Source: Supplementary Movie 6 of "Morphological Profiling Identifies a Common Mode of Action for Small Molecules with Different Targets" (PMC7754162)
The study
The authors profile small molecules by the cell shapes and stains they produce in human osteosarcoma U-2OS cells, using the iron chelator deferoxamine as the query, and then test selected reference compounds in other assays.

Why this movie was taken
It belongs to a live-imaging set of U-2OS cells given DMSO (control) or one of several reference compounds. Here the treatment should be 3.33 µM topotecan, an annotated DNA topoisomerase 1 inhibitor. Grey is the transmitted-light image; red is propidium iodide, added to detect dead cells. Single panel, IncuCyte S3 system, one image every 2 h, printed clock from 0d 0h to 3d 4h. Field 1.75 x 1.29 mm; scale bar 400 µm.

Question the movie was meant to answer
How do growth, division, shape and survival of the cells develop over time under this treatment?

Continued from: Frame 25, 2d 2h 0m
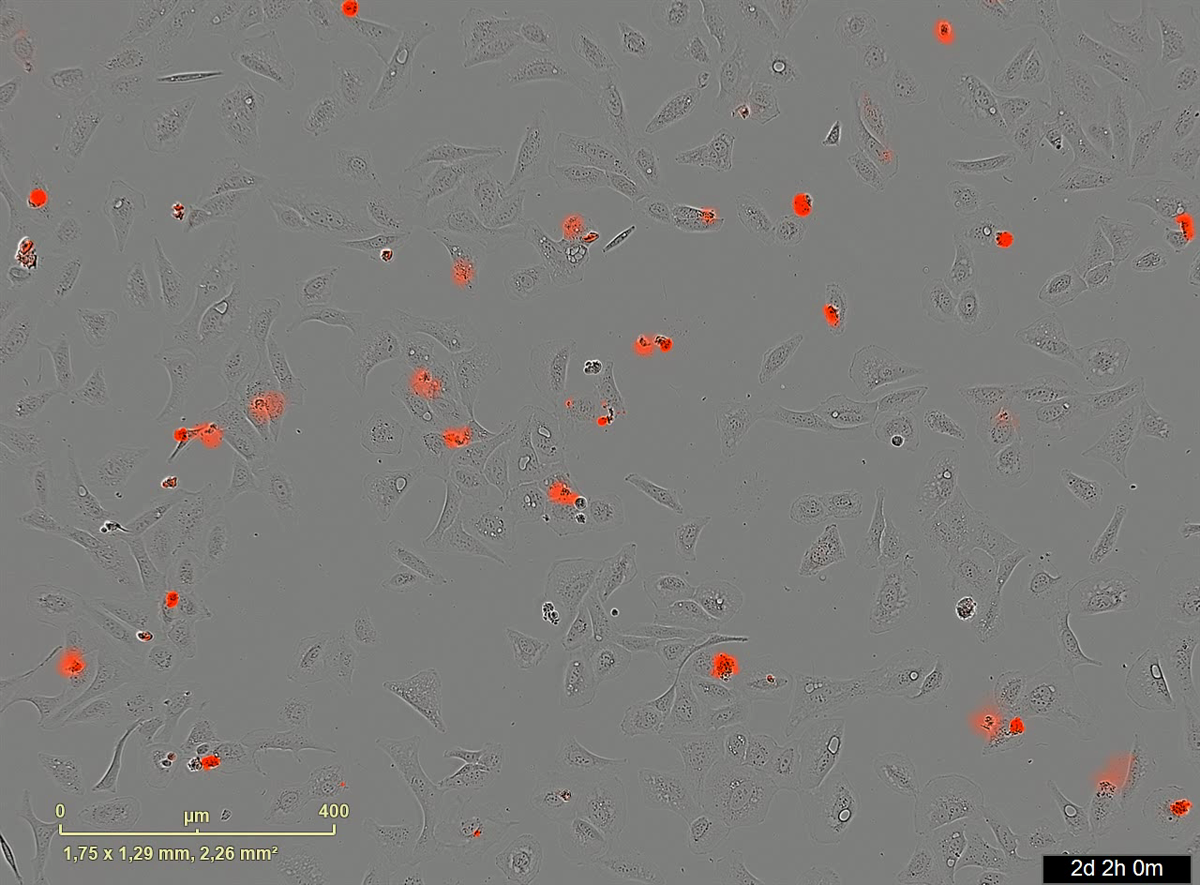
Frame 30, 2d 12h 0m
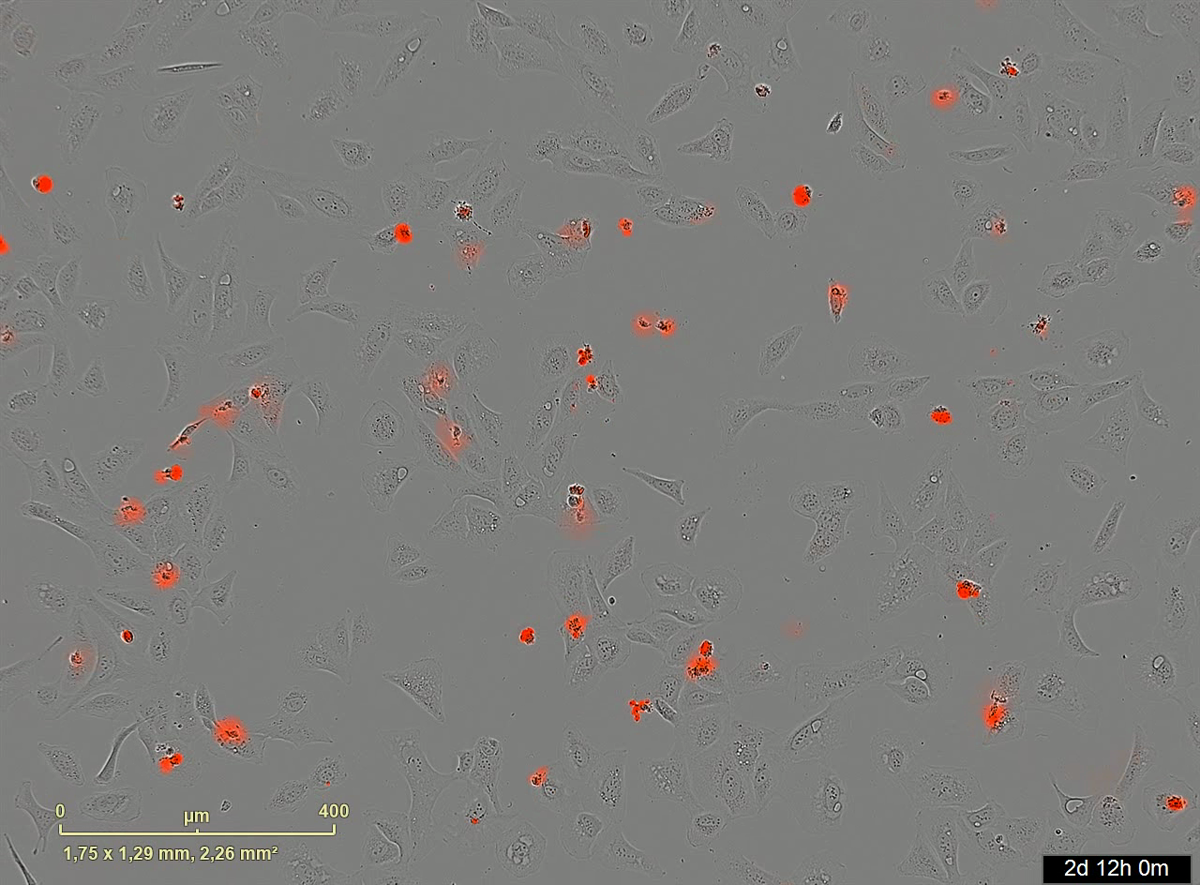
The population keeps eroding one cell at a time, with fresh collapses in nearly every two-hour interval and no single synchronous wave. One spread cell below and left of centre is flat at 2d 8h, a shrunken blebbing body by 2d 10h and strongly propidium iodide-positive by 2d 12h. Another, farther right, is blebbing at 2d 6h and dye-positive by 2d 8h. The blebbing bodies seen at 2d 2h also mostly fail within 2 to 6 h. Near the centre, however, a compact sphere present since 2d 0h still excludes the dye after 12 h, while a blebbing body that joins it at 2d 8h begins to admit dye by 2d 12h.

Scattered timing, even among neighbours, fits cells carrying unequal DNA damage and crossing an apoptotic threshold independently, though caspases and breaks are not visible here. Older labelled remains spread and fade, so dye area still undercounts deaths.

I see no convincing division. Most survivors stay attached; many are broad and granular, and a large triangular cell and an elongated pair persist undivided, consistent with durable arrest.

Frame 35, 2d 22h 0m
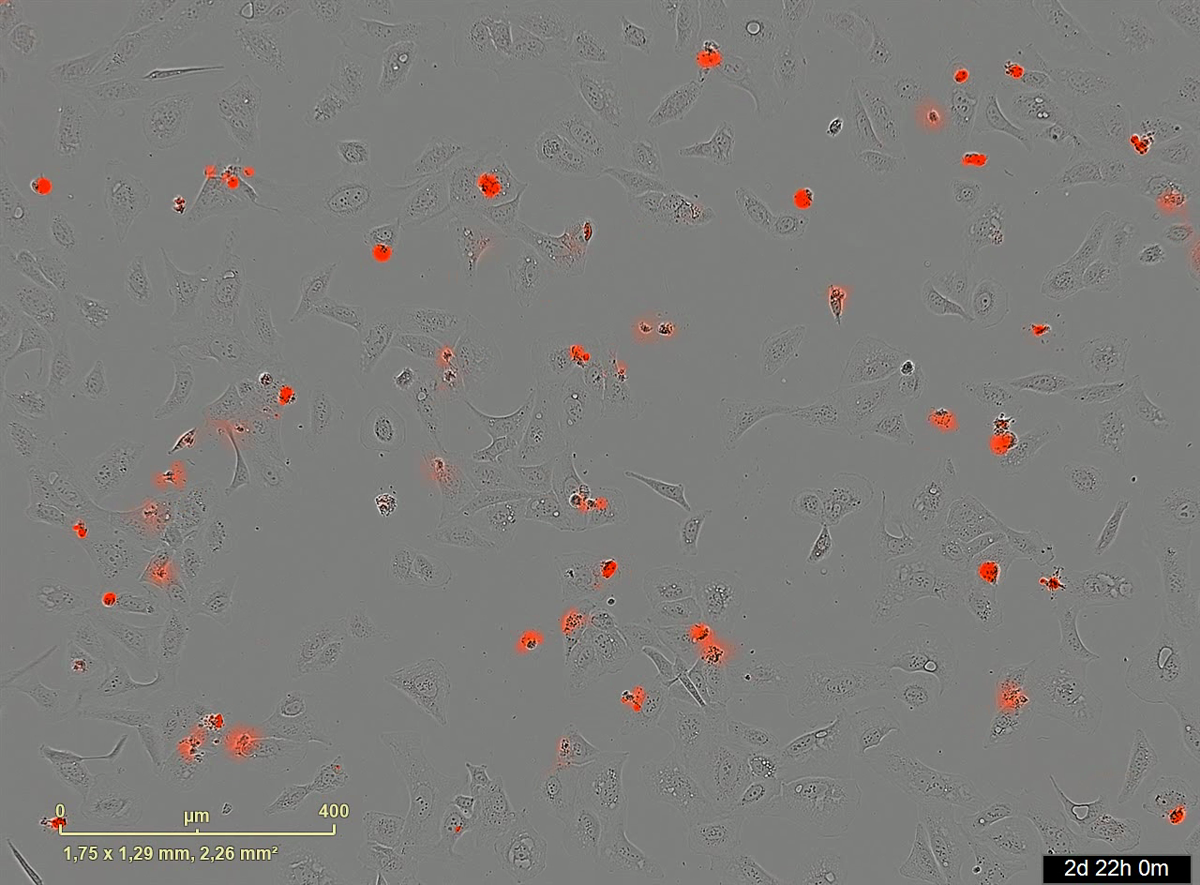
The population is still losing cells one at a time, with little sign of replacement. A cell just below centre is spread at 2d 16h, a blebbing, propidium iodide-negative body at 2d 18h and strongly dye-positive by 2d 20h. Cells at the upper left and lower right collapse and take up dye just as quickly.

Membrane failure is not always that fast. A cell right of centre shrinks into a blebbing ball by 2d 16h and still excludes dye at 2d 22h. The compact sphere near the centre stays unlabelled, as does a body nearer the top that has condensed gradually from a triangular spread cell, which could still be alive. The collapse is therefore probably an active, apoptosis-like programme, with rupture as a separate later step. In other work that step is often active too, driven by the membrane protein NINJ1 (PMC10307626). A newly blebbing, dye-negative cell left of centre at 2d 22h shows cells are still entering the programme.

I see no convincing division. Most survivors remain broad, granular and attached; they still crawl and change contacts, so the apparent arrest spares adhesion and motility.

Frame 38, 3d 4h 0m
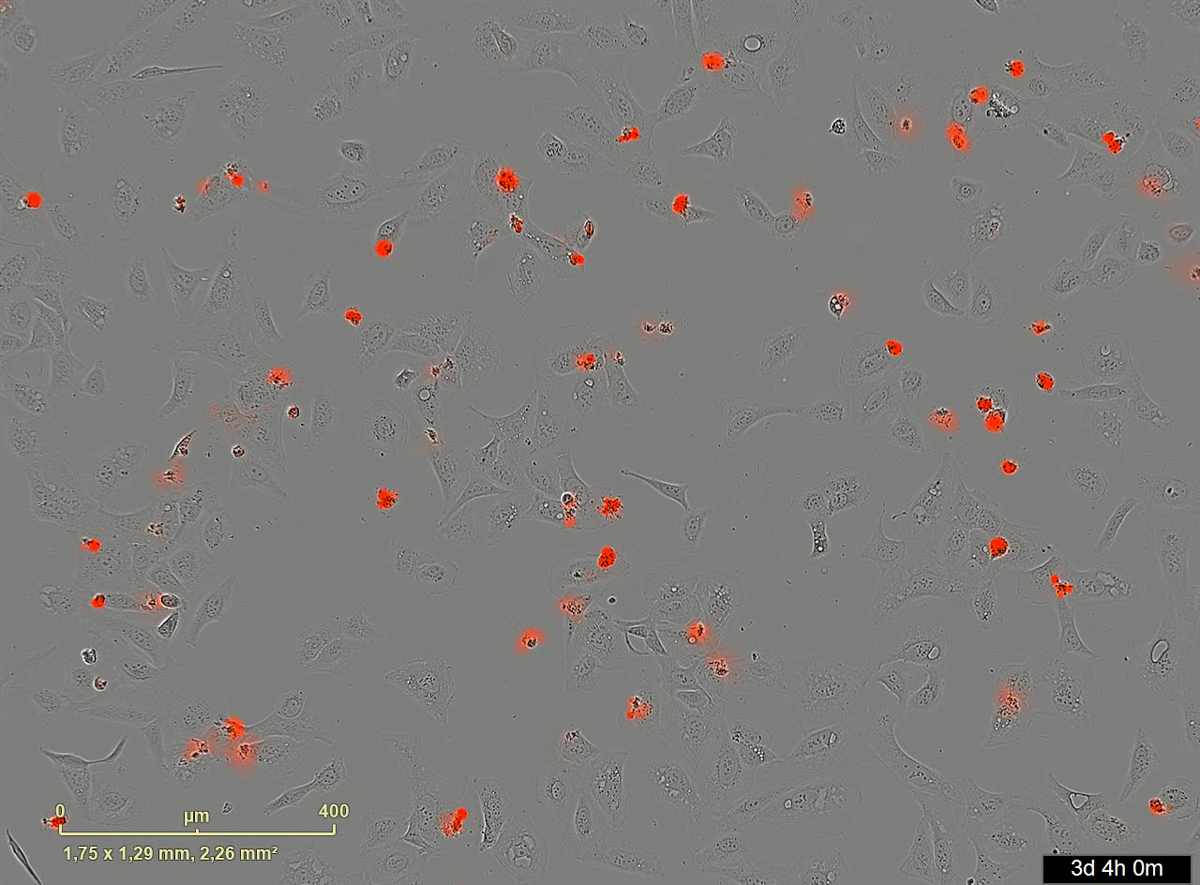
Cells keep entering the apoptosis-like programme one by one to the end, and the rest stay arrested. One cell just below centre is still spread at 3d 0h, blebs violently while excluding propidium iodide at 3d 2h, and is strongly positive by 3d 4h. The cell left of centre that was blebbing at 2d 22h also fills with dye. The ball right of centre, which collapsed between 2d 14h and 2d 16h, excludes it until 3d 2h and marks only by 3d 4h, so the observed lag to rupture ranges from about 2 h to 10–14 h. The compact sphere near the centre still excludes dye about 28 h after it appeared. Fresh dye-negative bodies at the upper right and lower left will probably follow. The compact body near the top remains unlabelled, too long for normal mitosis.

I see no convincing division. After three days, many broad, granular cells remain attached, and neighbours differ in fate. This fits durable arrest with slow, asynchronous death, probably reflecting unequal topotecan-induced damage or p53 signalling, though neither was measured.

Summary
U-2OS cells adhere, crawl and normally divide about daily. Topotecan, the likely treatment, traps topoisomerase 1 on nicked DNA. In other work, replication forks hitting these complexes create breaks that activate ATR/ATM and p53/p21, causing arrest or apoptosis.

Here the cells start sparse and mostly spread. Some mitoses finish by 2 h, at least half a dozen more by 14 h, and one last clear division gives two flat daughters by 1d 2h. Cell number rises at most slightly, so the population seems largely arrested by about 12–24 h. The area covered by cells grows by roughly a third in the first day and then stays level. Survivors stay attached and motile, and many look broader and more granular, suggesting that growth outlasts division.

Deaths are few until about 14 h, rise from about 16 h, include a burst at 1d 4h to 1d 8h and continue asynchronously to 3d 4h. Spread cells contract and bleb before admitting propidium iodide, consistent with apoptosis followed by membrane rupture. Many cells nevertheless remain attached at the end. DNA damage, p53 and caspases were not measured, so the mechanism remains inferred.

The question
The movie answers much of it. Population growth stalls: cells cover about a quarter of the field at 2 h and a third from 1d 0h to 3d 4h, whereas in the paper's DMSO movie they go from about half to nearly all of it by 1d 6h, with mitoses throughout. That control started about twice as dense, so growth rates are not strictly matched. Division becomes rare, with no convincing event after 1d 2h, although 2 h sampling misses some; a cell that rounds at 1d 18h re-spreads undivided. Shape shifts from mainly slender or polygonal cells at 0d 0h to many broad, granular cells at 2d 12h and 3d 4h. Survival falls gradually, but many cells last to 3d 4h. The DMSO field also gains several times more dye-positive bodies after about 2d 8h, when far more cells are crowded together, so total dye does not isolate the drug's effect. The early deaths here occur with space to spare. Field shifts, fading corpses and late dye uptake prevent a reliable death rate, and treatment identity rests on file order.

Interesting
First, the delay from collapse to propidium iodide entry ranges from about 2 h to 10–14 h, and one compact sphere stays unlabelled for about 28 h. I am confident of the variation, less so of its cause: corpses may differ in how actively NINJ1 ruptures their membranes. Imaging annexin V, a caspase-3/7 reporter and propidium iodide every 10 min, with and without caspase inhibition or NINJ1 loss, would test this.

Second, even sisters differ: one daughter of the 2 h division collapses at 16 h while the other stays spread, yet both daughters of the 1d 2h division were alive at 1d 14h. In MCF-7 cells many G2 cells divide despite topotecan, and their daughters die unusually often (PMC2747574). U-2OS cells also carry an activating truncation of Wip1, a p53 antagonist (PMC5077964), which could make arrest less uniform. The asynchrony is clear; the cause is speculative. FUCCI and p53 reporters with lineage tracking would test it.

Third, some late survivors are broad and granular, and a few contain large clear vacuoles at 3d 4h. This could be senescence, lysosomal expansion or engulfed cells. I am moderately sure of the change, but several vacuoles exist by 0d 20h and one vacuolated cell is present from the start. LysoTracker, p21, senescence-associated β-galactosidase and drug washout would help distinguish these.

